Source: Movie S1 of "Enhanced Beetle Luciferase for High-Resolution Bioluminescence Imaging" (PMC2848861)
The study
The authors made a green-emitting luciferase, ELuc, by adapting the cDNA of a Brazilian click beetle luciferase for mammalian cells. They test it as a probe for bioluminescence imaging, in which cells make their own light from added D-luciferin and no excitation light is used.

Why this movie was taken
To try ELuc as a single-cell reporter of gene expression in primary cultured cells, where transfection efficiency is low. Rat primary astrocytes were transiently electroporated with ELuc fused to a destabilising PEST sequence, driven by the promoter of the mouse clock gene mPer2, and treated with dexamethasone before recording. Grey level is emitted light; brighter means more luciferase activity, read as mPer2 promoter activity. Only luminescence is shown, in a single panel. Each image is a 9 min exposure, one every 10 min for 96 h, 4× objective, 37°C. The number at bottom right matches elapsed hours. There is no scale bar in the frames.

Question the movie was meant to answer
Can light from individual astrocytes be followed over several days, does it change with time, and do different cells behave alike?

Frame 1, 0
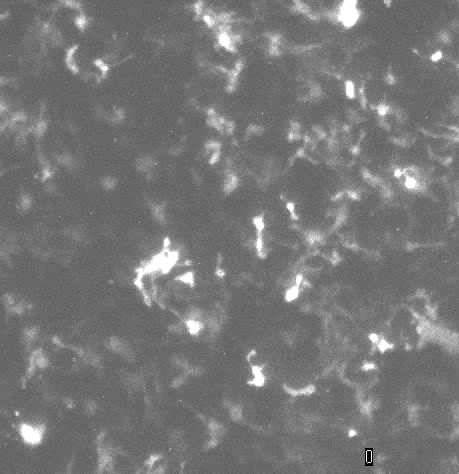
Each astrocyte here carries a circadian clock built on delayed negative feedback. From other work, CLOCK and BMAL1 switch on *Per2* through E-box elements, and PER and CRY proteins accumulate, enter the nucleus and repress that drive until they are degraded, giving a cycle of about 24 h. Dexamethasone acts through the glucocorticoid receptor, which induces *Per* genes and can bring separate cellular clocks to a common phase. The reporter ELuc oxidises D-luciferin using ATP and oxygen, and its PEST tag speeds degradation so that light can fall when the promoter quietens. The recording will test whether individual cells rise and fall, and whether they do so together.

At the start, many astrocytes already express the reporter, but very unequally: a few somata and clusters are intensely bright beside many faint cells. Enzyme fills cell bodies and reaches into branched or slender processes, so individual shapes can be recognised, although clustered or overlapping cells are hard to separate. The dark gaps probably hold untransfected or weakly expressing cells. Much of the inequality probably reflects plasmid copies received at electroporation, as well as promoter activity, so brightness cannot yet be read as clock phase; each cell's change over time will be more informative.

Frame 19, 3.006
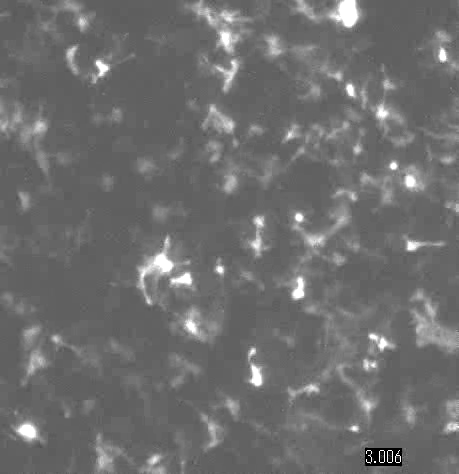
Reporter output is already diverging between astrocytes. The large branched cell loses light gradually over these 3 h, so its soma and arms now separate from what was one bright mass, and the two-lobed cell beside it also weakens. Over the same hours, a faint cell toward the right edge brightens into a distinct soma with one long process. With PEST shortening enzyme life, dimming probably means that new ELuc synthesis no longer keeps pace with degradation, perhaps as an early dexamethasone response wanes. Opposite changes within one dish argue against substrate supply alone, but cell health, ATP or plasmid expression could also differ, and 3 h is too short to show a rhythm.

The cells are also moving and changing shape. One elongated cell draws in to a compact sphere by about 2 h, and another near the right edge shifts position. Rounding could be retraction, pre-division or stress; light alone cannot tell. Such shape changes concentrate enzyme, so local brightness is not purely promoter activity.

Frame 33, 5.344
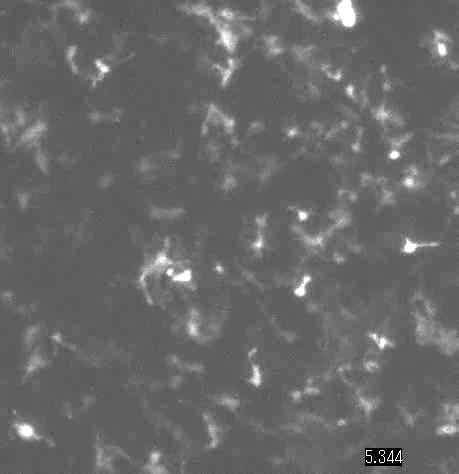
Reporter output is now falling in most astrocytes, so the decline looks more like a shared trend than cell-by-cell divergence. The large branched cell keeps fading until its arms are faint. The soma below it dims too, as do several cells and the fine process network on the right, mostly gradually. Probably *mPer2* promoter drive, perhaps first raised by dexamethasone, is waning while PEST-tagged enzyme is degraded. A general drop in luciferin or ATP could contribute, but the wedge-shaped cell beside the branched one stays bright, and the right-edge cell's soma becomes fuller and brighter. The brightest cells are saturated, so they could be declining unseen.

Some cells also remodel. A compact cell right of centre extends a short process by about 5 h, so at least this compact form is not terminal rounding. Another small round cell migrates a short distance. By 4.5 h a compact bright spot appears beside the wedge-shaped cell, either a new or moving cell or a concentrated part of a neighbour. One fall is not yet a rhythm.

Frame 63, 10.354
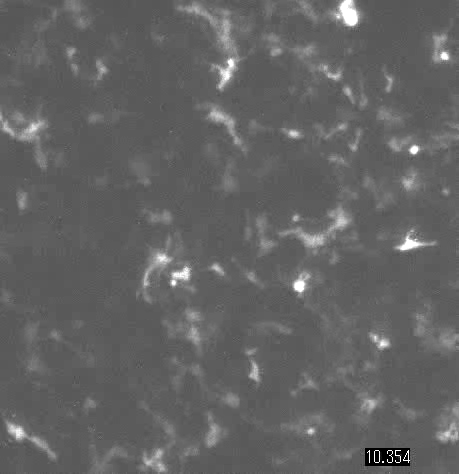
Reporter output is now diverging: the fall continues in many astrocytes, especially faint cells and the fine network on the right, but it is no longer general. The large branched cell has roughly levelled off, while the curved cell right of centre and the branched cell at upper centre become brighter and better defined. The wedge-shaped cell finally dims late in the interval. Probably promoter drive is low or still waning in most cells and holding or recovering in others; spreading and focus could mimic part of this. No cell has completed a cycle.

Shape change is as prominent. The right-edge cell grows a second arm by about 7 h, then flattens into a spindle. The lower-left cell elongates, and a round cell migrates steadily rightward. The two-lobed cell draws into a sphere. The compact cell above the curved one withdraws its process and fades to a dot after about 8 h, possibly losing ATP or dying, so extending a process did not guarantee recovery, as I earlier implied.

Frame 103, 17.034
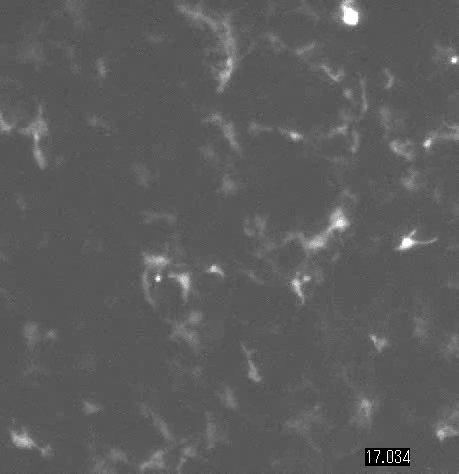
Reporter output barely falls until about 12-13 h, helped by small gains in cells such as the branched cell at upper centre, and then drops across most astrocytes with no shared recovery by 17 h. The branched cell, the elongated cell below it and many faint cells all fade gradually after this pause. *mPer2* drive is probably low while PEST-tagged enzyme clears, but luciferin depletion or plasmid loss would give much the same slope; a later common rise would favour the clock. The spindle cell near the right edge stays bright. In the curved cell, one end stays bright while the opposite arm fades, which looks more like enzyme redistribution or arm withdrawal than induction.

Rounding proves reversible in one cell: the bright round cell below the curved one puts out a process by 11-12 h and is slender and forked by 16 h. The lower-left cell instead shortens. The spot beside the wedge-shaped cell moves away into the branched cell's arc, so it is a separate body, probably a small motile cell or fragment. The faded dot above the curved cell disappears, consistent with death but not proving it.

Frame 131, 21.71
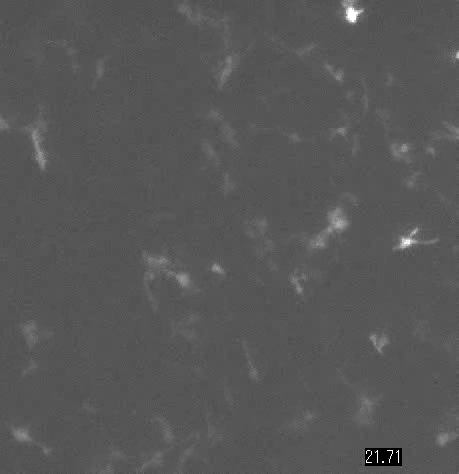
Reporter output keeps sinking across most astrocytes, gradually and with no common upturn by 21.7 h. The upper-centre branched cell, the curved cell's arms and the fine network on the right are now barely visible, as expected if *mPer2* drive is low while PEST-tagged ELuc clears. This may be a clock trough, but one decline cannot exclude falling luciferin or plasmid loss. Two exceptions argue against substrate supply as the sole cause: the right-edge spindle cell stays brighter than its neighbours, with well-defined arms, although it too is dimming, and the branched cell at far left holds or slightly gains light in its lower arm.

The small body inside the branched cell's arc fades by about four-fifths over some 4 h, faster than most neighbours but without a sudden step, and a faint spot remains. Reduced promoter drive and enzyme turnover could explain this, with ATP loss or spreading as possible contributors; it does not look like lysis. Elsewhere, the saturated cell at the top extends short points from a rounded outline, and the wedge-shaped cell changes shape while fading.

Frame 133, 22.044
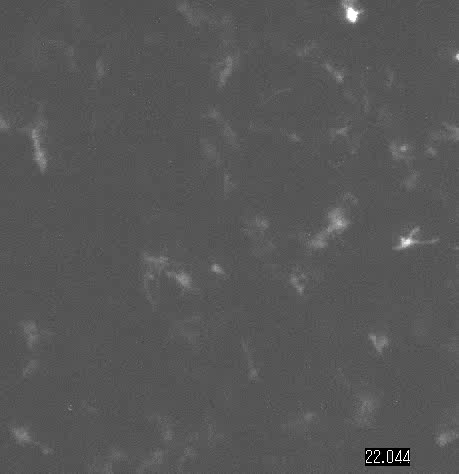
The astrocytes keep the same low, unequal reporter output, and no cell clearly starts to recover or drops out in these 20 min. The right-edge spindle cell holds its bright soma and both arms. The branched cell at far left, the two-part mass left of the spindle cell and the saturated cell at the top also persist with similar shape and light. That fits the biology: a change in *mPer2* transcription must pass through mRNA, new ELuc and loss of old PEST-tagged enzyme, so promoter shifts should probably take longer than this to show.

The faintest processes appear to soften, shift or vanish together in the last 10 min, which coincides with a video-compression refresh and is not evidence of retraction. At the same refresh a thin arc becomes distinct at upper centre. Its smooth, continuous outline suggests a real, faintly lit astrocyte that compression had hidden, so its sudden appearance does not date an outgrowth or induction. For the same reason, earlier readings of the faintest networks deserve less weight. Whether this is a clock trough remains open.

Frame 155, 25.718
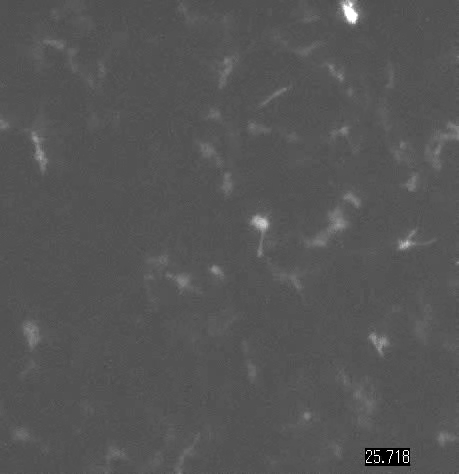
Reporter output passes its population low at about 24-25 h and begins to recover in a scattered subset of astrocytes, the first upturn shared by several separate cells. A faint, diffuse cell near the centre brightens from about 22.7 h and is an intense soma with one straight process by about 24.5 h. More gradually, the slender cell at upper centre, the curved cell at the right edge above the spindle cell and the angular cell at upper left also gain light, and the thin upper-centre arc strengthens. Renewed *mPer2* drive, as PER/CRY repression lifts, would fit this timing about a day into recording, but a full cycle is not yet shown. The central cell also compacts, so concentrated enzyme probably contributes.

Recovery is not universal: the arc of the branched cell keeps fading and the spindle cell dims somewhat, suggesting different phases, health or plasmid retention. Rising cells argue against simple luciferin exhaustion.

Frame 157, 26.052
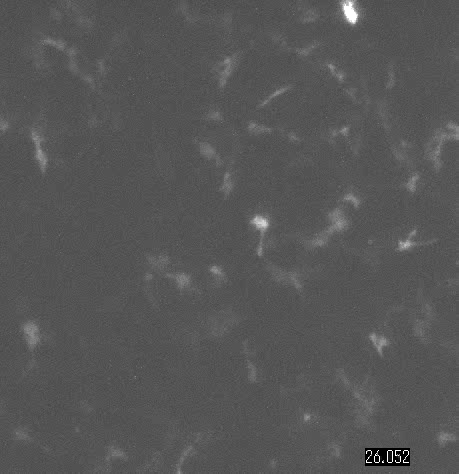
The astrocytes hold the reporter levels they had reached, and no cell clearly rises, fades or drops out in these 20 min. The central cell that brightened so quickly keeps an intense soma and its single straight process, so its gain was not a momentary flash. Its output is now about steady, with new ELuc synthesis probably near balance with PEST-driven loss, although compaction could still account for part of its brightness. The slender upper-centre cell and the curved right-edge cell also keep most of their light, while the spindle cell retains its bright soma and both arms. Steadiness over so short a time is expected for a transcriptional rhythm and neither supports nor weakens the idea of a clock-driven recovery.

The finest processes sharpen or soften together across the dish in the last 10 min, and a tiny ring appears near the spindle cell; this coincides with a change in image grain, probably a compression refresh, so I do not read outgrowth, death or induction into it.

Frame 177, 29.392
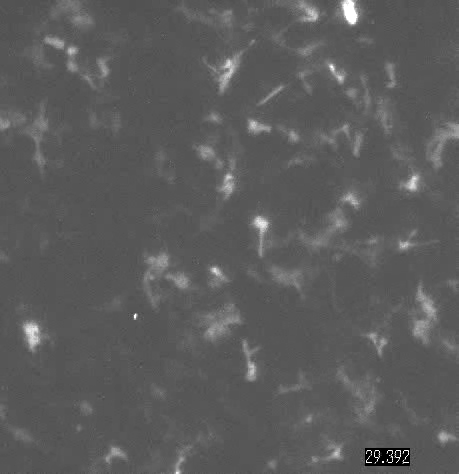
Reporter output now climbs in most of the visible astrocytes, the common upturn that was missing at 17 and 22 h. The rise is gradual over about 3 h and spans the dish: the slender upper-centre cell becomes a bright branched cell, the diffuse cell below centre and the pair at lower right strengthen, and cells that had sunk to near background reappear among them. This probably reflects renewed *mPer2* drive as PER/CRY repression lifts, with new ELuc outpacing PEST-driven loss. Near-coincident rises in separated cells fit phases aligned by dexamethasone. They also show that luciferin exhaustion or plasmid loss cannot alone explain the earlier fall, though a medium-wide metabolic change is not excluded.

Not every cell joins: the spindle cell dims, the central cell stays about level, and the far-left cell's lower arm weakens as its upper arms spread. Newly visible arms, such as the fork on the lower-centre cell, may be existing processes refilling with enzyme rather than outgrowth. No peak is evident yet.

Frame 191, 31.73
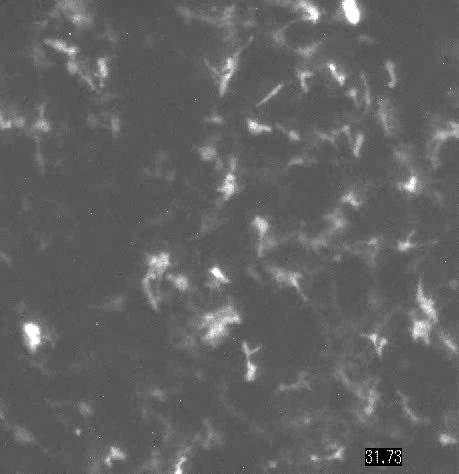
Reporter output keeps climbing in many astrocytes, gradually and without a common peak, so the shared upturn has now lasted more than 5 h. The lower-left cell brightens towards saturation, the diffuse cell below centre gains sharp edges, the lower-right pair strengthens, and a slender cell emerges from near background below that pair. The spindle cell, dimming until about 28 h, now gains light, so it is probably a late cell rather than one outside the rhythm. The branched cell left of centre regains light in both its soma and the arc that was still fading at 25.7 h, and a small round body is visible again inside that arc. Their fading was therefore probably not plasmid loss or death. New ELuc synthesis probably still outpaces PEST-driven loss as *mPer2* drive stays high.

The central cell, among the first to rise, dips to a low near 31 h and then starts to regain light. So brief a dip is more likely spreading or redistribution of enzyme after its earlier compaction than a clock-driven fall. The far-left cell's lower arm and the right-edge curved cell's lower arm fade while other parts stay bright, suggesting enzyme redistribution or arm withdrawal rather than a promoter change. Alignment between cells therefore looks partial, and a second fall is needed to establish a rhythm.

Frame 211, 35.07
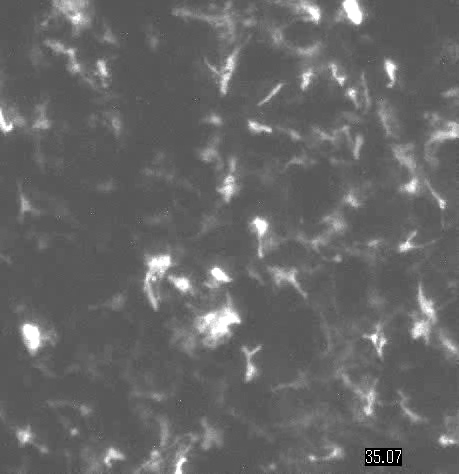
Reporter output is still rising in many astrocytes, but some cells have levelled off or begun to fall, so the population may be nearing its peak. The diffuse cell below centre climbs steadily towards saturation, and the branched cell left of centre and its compact neighbour strengthen with it. The spindle cell also brightens until about 34-35 h. In these cells *mPer2* drive is probably still high enough for ELuc synthesis to outpace PEST-driven loss. About 10-11 h have passed since the population low near 24-25 h, so a turnover soon would fit a roughly 24 h clock.

The central cell brightens again to saturation in its soma, as expected if its short dip did not reflect the clock. By contrast, the angular cell at upper left and the lower-right pair pass a peak at about 33 h and fade modestly, while the forked cell levels off, perhaps from earlier phases or enzyme spreading.

Cells also keep emerging from near background: a pointed cell at far left, and a slender cell above the spindle cell whose end forms a bright spot by about 34.5 h. Induction, migration or outgrowth could explain these.

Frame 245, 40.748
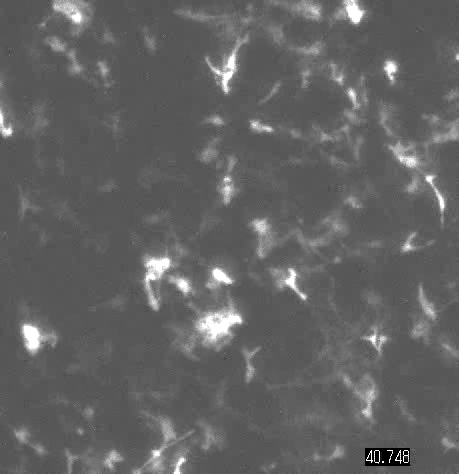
Reporter output peaks at about 36 h and then turns over in many astrocytes, beginning a second, gradual fall after the shared rise. The pointed cell at far left, the forked cell, the curved right-edge cell and the lower-right pair all fade, and many dim cells sink towards background. PER/CRY repression is probably lowering *mPer2* drive again, so PEST-driven loss outpaces new ELuc. Fall, rise and fall now support a rhythm, but the first fall may have included a waning dexamethasone response, so these turns do not yet give a reliable period.

Phases are not uniform. The slender cell above the spindle cell brightens steadily along its length until about 39 h, and the upper-centre branched cell gains light until about 38 h. The star-shaped cell below and right of the central cell sharpens into a bright, narrow form by about 38 h, so compaction may add to induction there. Conversely, the central cell dims as its process broadens into a diffuse fan, suggesting enzyme spreading as well as reduced output. The cell below centre is still partly saturated, but its bright area is largest at about 37-38 h and then shrinks, so it too is turning over.

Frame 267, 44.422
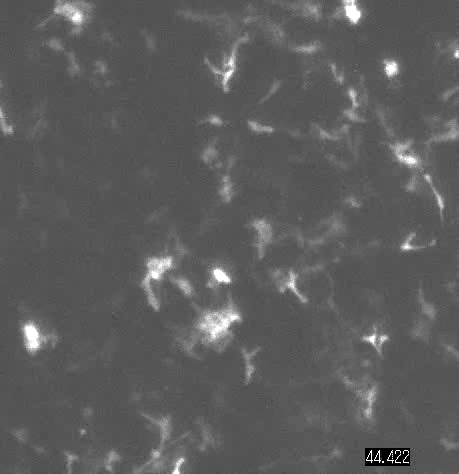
Reporter output keeps falling gradually across most astrocytes, and the second decline now includes cells that had lagged. The cell below centre drops almost completely out of saturation, exposing uneven light within it. The slender cell above the spindle cell, the upper-centre branched cell and the star-shaped cell near the central cell also dim after rising until about 38-40 h. They probably peaked one to a few hours later than the pointed far-left cell, which continues to sink, so the clocks look loosely aligned rather than identical. PER/CRY repression probably keeps *mPer2* drive low while PEST-tagged ELuc clears. Coming so long after treatment, this second fall is harder to attribute to a waning acute dexamethasone response, though a slow loss of plasmid or substrate could deepen it.

Some cells resist the trend. The spindle cell, now V-shaped, holds its light and its side arm becomes clearer, while the compact cell above the one below centre stays saturated, hiding any change. The upper-right compact cell loses its short tail and rounds up, brightening until about 42.6 h before it fades, so retraction may help keep it bright.

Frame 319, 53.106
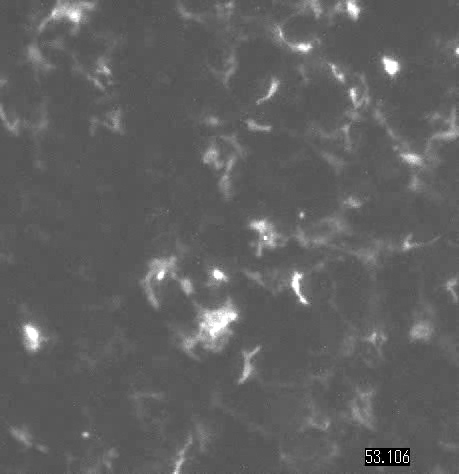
The astrocytes pass through a second shared low and begin to recover, the strongest evidence so far for a circadian rhythm. The cell below centre and the forked cell dim gradually to a minimum at about 47-49 h, then regain light by 53 h. The narrow cell to their right brightens to saturation, and faint cells at upper left reappear. The population low near 48 h comes about 24 h after the one near 24-25 h, as expected if PER/CRY repression lifts once per cycle and new ELuc again outpaces PEST-driven loss. Recovery also argues that plasmid loss or luciferin depletion did not cause the whole second fall.

Other cells do not recover in step. The slender cell above the spindle cell fades almost completely, and the upper-centre branched cell and the four-pointed cell at lower right stay dim after falling, perhaps from later phases, spreading or poor health. In the branched cell left of centre, a compact spot brightens as the arms weaken, suggesting enzyme concentration or an overlapping cell. The crescent cell near the top brightens while gaining a visible curved arm, so induction and shape change may both contribute.

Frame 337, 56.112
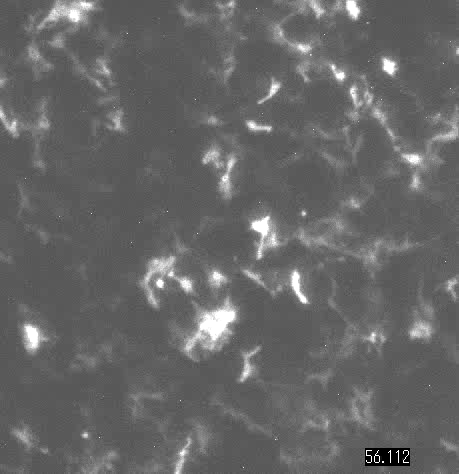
Reporter output now rises in most astrocytes, extending the second recovery to cells that had lagged. The cell below centre climbs steadily back to saturation, the two-part cell above centre and the lower-right compact cell strengthen, and the far-left cells and the chain of cells above the spindle cell regain light along their arms. *mPer2* drive is probably in its daily rising phase, with new ELuc again outpacing PEST-driven loss. The broad gain, about a day after the 25-32 h rise, supports a loosely synchronised rhythm.

The central cell changes fastest: its soma saturates and one straight process reappears by about 54.6 h, while the diffuse fan beside it persists. This resembles its form near 24.5 h, but renewed compaction may add to induction, so the roughly 30 h gap is not a clean period.

The crescent cell's brightest part and the compact cell above the one below centre stay dim instead, and the spindle cell fades until it is lost in diffuse light from its neighbours, so it no longer follows the rise. The spot in the branched cell leaves the arm and settles inside its arc, so it is more likely a separate, motile cell or fragment than concentrated enzyme.

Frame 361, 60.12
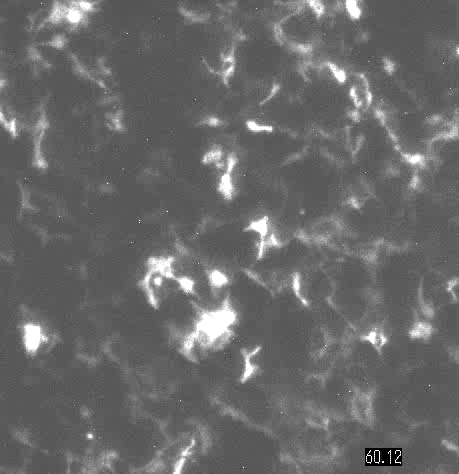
Reporter output keeps climbing in most astrocytes, so the second rise has now lasted more than 7 h. The two-part cell above centre, the branched cell left of centre and the far-left cells gain light gradually, while the cell below centre saturates over a larger area. *mPer2* drive probably remains high enough for ELuc synthesis to outpace PEST-driven loss. Many cells were also still rising at 35 h, about one day earlier, which fits a circadian cycle, though saturation hides some peaks.

Late cells are joining: the four-pointed cell at lower right brightens sharply, and the compact cell above the one below centre returns to saturation, so its earlier dimming was not lasting decline. The upper-centre branched cell regains light and shows a thin curved arm, by refilling or outgrowth.

The narrow cell right of the cell below centre instead dims and thins from about 58 h, and the upper-right compact cell loses more than half its light, perhaps from earlier phases or poorer health. The motile spot stays bright inside the arc, so it is not failing. Alignment remains loose.

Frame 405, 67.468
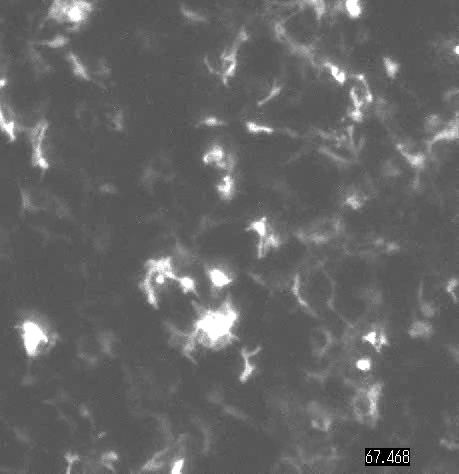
Reporter output reaches a broad second peak at about 61-64 h and then turns over in many astrocytes, starting a third gradual fall. The lower lobe of the two-part cell above centre, the central cell, the lower-right compact cell and the chain near the right edge all lose light, and much of the faint network sinks towards background. The saturated area of the cell below centre also shrinks after about 63 h. *mPer2* drive is probably falling under renewed PER/CRY repression while PEST-tagged ELuc clears. The previous population peak came at about 36 h, so this one follows roughly a day later, as a loosely synchronised circadian rhythm predicts.

Other cells are late. The upper lobe of the two-part cell still gains light until about 66-67 h as its lower lobe falls, which suggests two cells with different timing, and the lower-left cell keeps rising. A compact body below the four-pointed cell appears faintly at about 62 h and climbs steadily to saturation by about 66 h. This could be late-phase induction, but rounding could also concentrate its enzyme. The ring-shaped cell beneath it brightens along one side. The spindle cell has sunk to background and shows no second-cycle peak. At lower left, a small spot fades out by about 65 h, through enzyme loss, death or movement out of focus.

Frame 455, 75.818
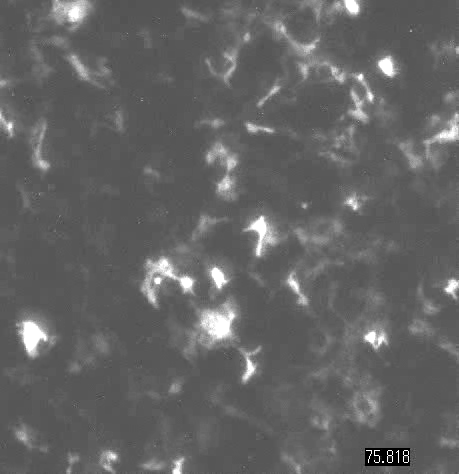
Reporter output completes its third gradual fall in many astrocytes, and some have already begun to recover, so cells are more spread in timing than at the previous low. The population low comes at about 73-75 h, roughly 25 h after the one near 48 h, as expected if PER/CRY repression recurs daily while PEST-tagged ELuc clears. The central cell leads, rising from about 70 h as its soma and straight process fill with light, and the narrow forked cell also strengthens from about 70 h. *mPer2* drive is probably returning in these. The cell below centre keeps losing light and saturated area throughout, without an upturn, and the two-part cell above centre and the far-left cells stay dimmer.

The upper-right compact cell instead brightens through most of the decline, until about 72-73 h, so phases or cell states still differ. The arc-shaped cell right of centre shortens, thickens and brightens, so compaction may contribute.

The compact body below the four-pointed cell elongates at about 69.6 h, shrinks to a dot by 70.3 h and is gone by about 72 h. Most of its light goes within an hour, too abrupt for its neighbours' rhythm. That suggests death or detachment, making my late-phase induction reading less likely.

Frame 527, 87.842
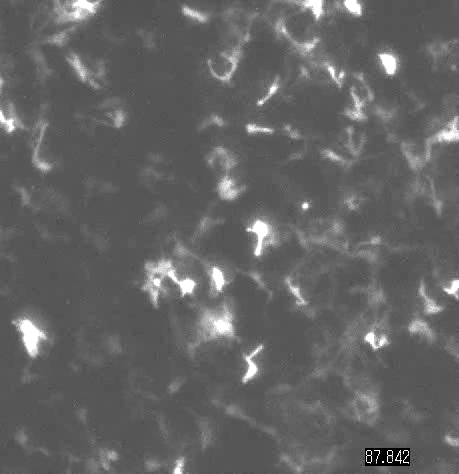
Reporter output makes a third recovery, but a patchier and weaker one than the last two, with a broad, low crest at about 84-88 h. The right-edge cells, the short rod and ring-shaped cells at upper centre, a cell at upper left and the faint lower-right network brighten gradually, as expected if *mPer2* drive returns about a day after the 53-60 h rise. The central cell rises to a peak near 82 h and then declines, its saturated area shrinking, so it again runs ahead of many others.

Other cells no longer follow. The cell below centre never turns up: it fades slowly through the interval and is clearly dimmer by 84-88 h, unlike its saturated third day. The arc-shaped cell right of centre brightens until about 80-82 h, then fades, while the upper lobe of the two-part cell dims as its lower lobe rounds up and, after about 82 h, brightens. Peaks are now more scattered than in the two earlier cycles, so drifting phases probably explain part of the weaker population response, but plasmid dilution, luciferin decline or failing health could also lower individual cells' output.

A faint dot right of the two-part cell becomes intense by about 80-82 h and stays compact, perhaps through rounding or concentrated enzyme. The forked cell brightens into a zigzag as one prong disappears, so its gain is not purely promoter activity.

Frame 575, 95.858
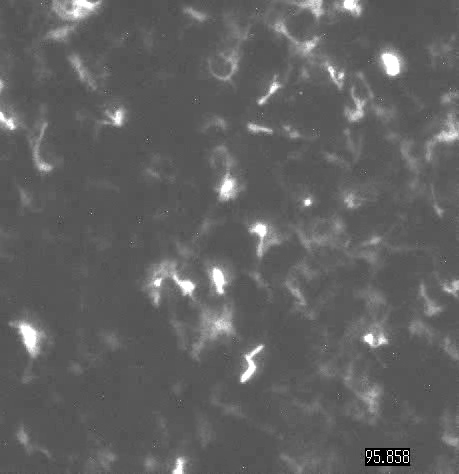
Reporter output turns over again, starting a fourth gradual fall in most astrocytes. The central cell's process drops out of saturation by about 92-93 h and its bright soma shrinks, while the branched cell left of centre, the cell below centre, the arc-shaped cell and the right-edge cells also fade. This comes roughly a day after the 60-67 h turnover, as expected if PER/CRY repression again lowers *mPer2* drive while PEST-tagged ELuc clears. With no later recovery recorded, declining luciferin, plasmid or health could contribute.

Phases or cell states still differ. The lower lobe of the two-part cell brightens into a compact core as its upper lobe fades, suggesting two cells or enzyme redistribution. The star-like cell at upper left also strengthens, and the zigzag cell stays saturated. The intense dot persists and drifts slightly, so it was not a brief flash.

Many individual astrocytes thus remained traceable for four days, with recurring, loosely aligned daily rises and falls but unequal brightness and timing.

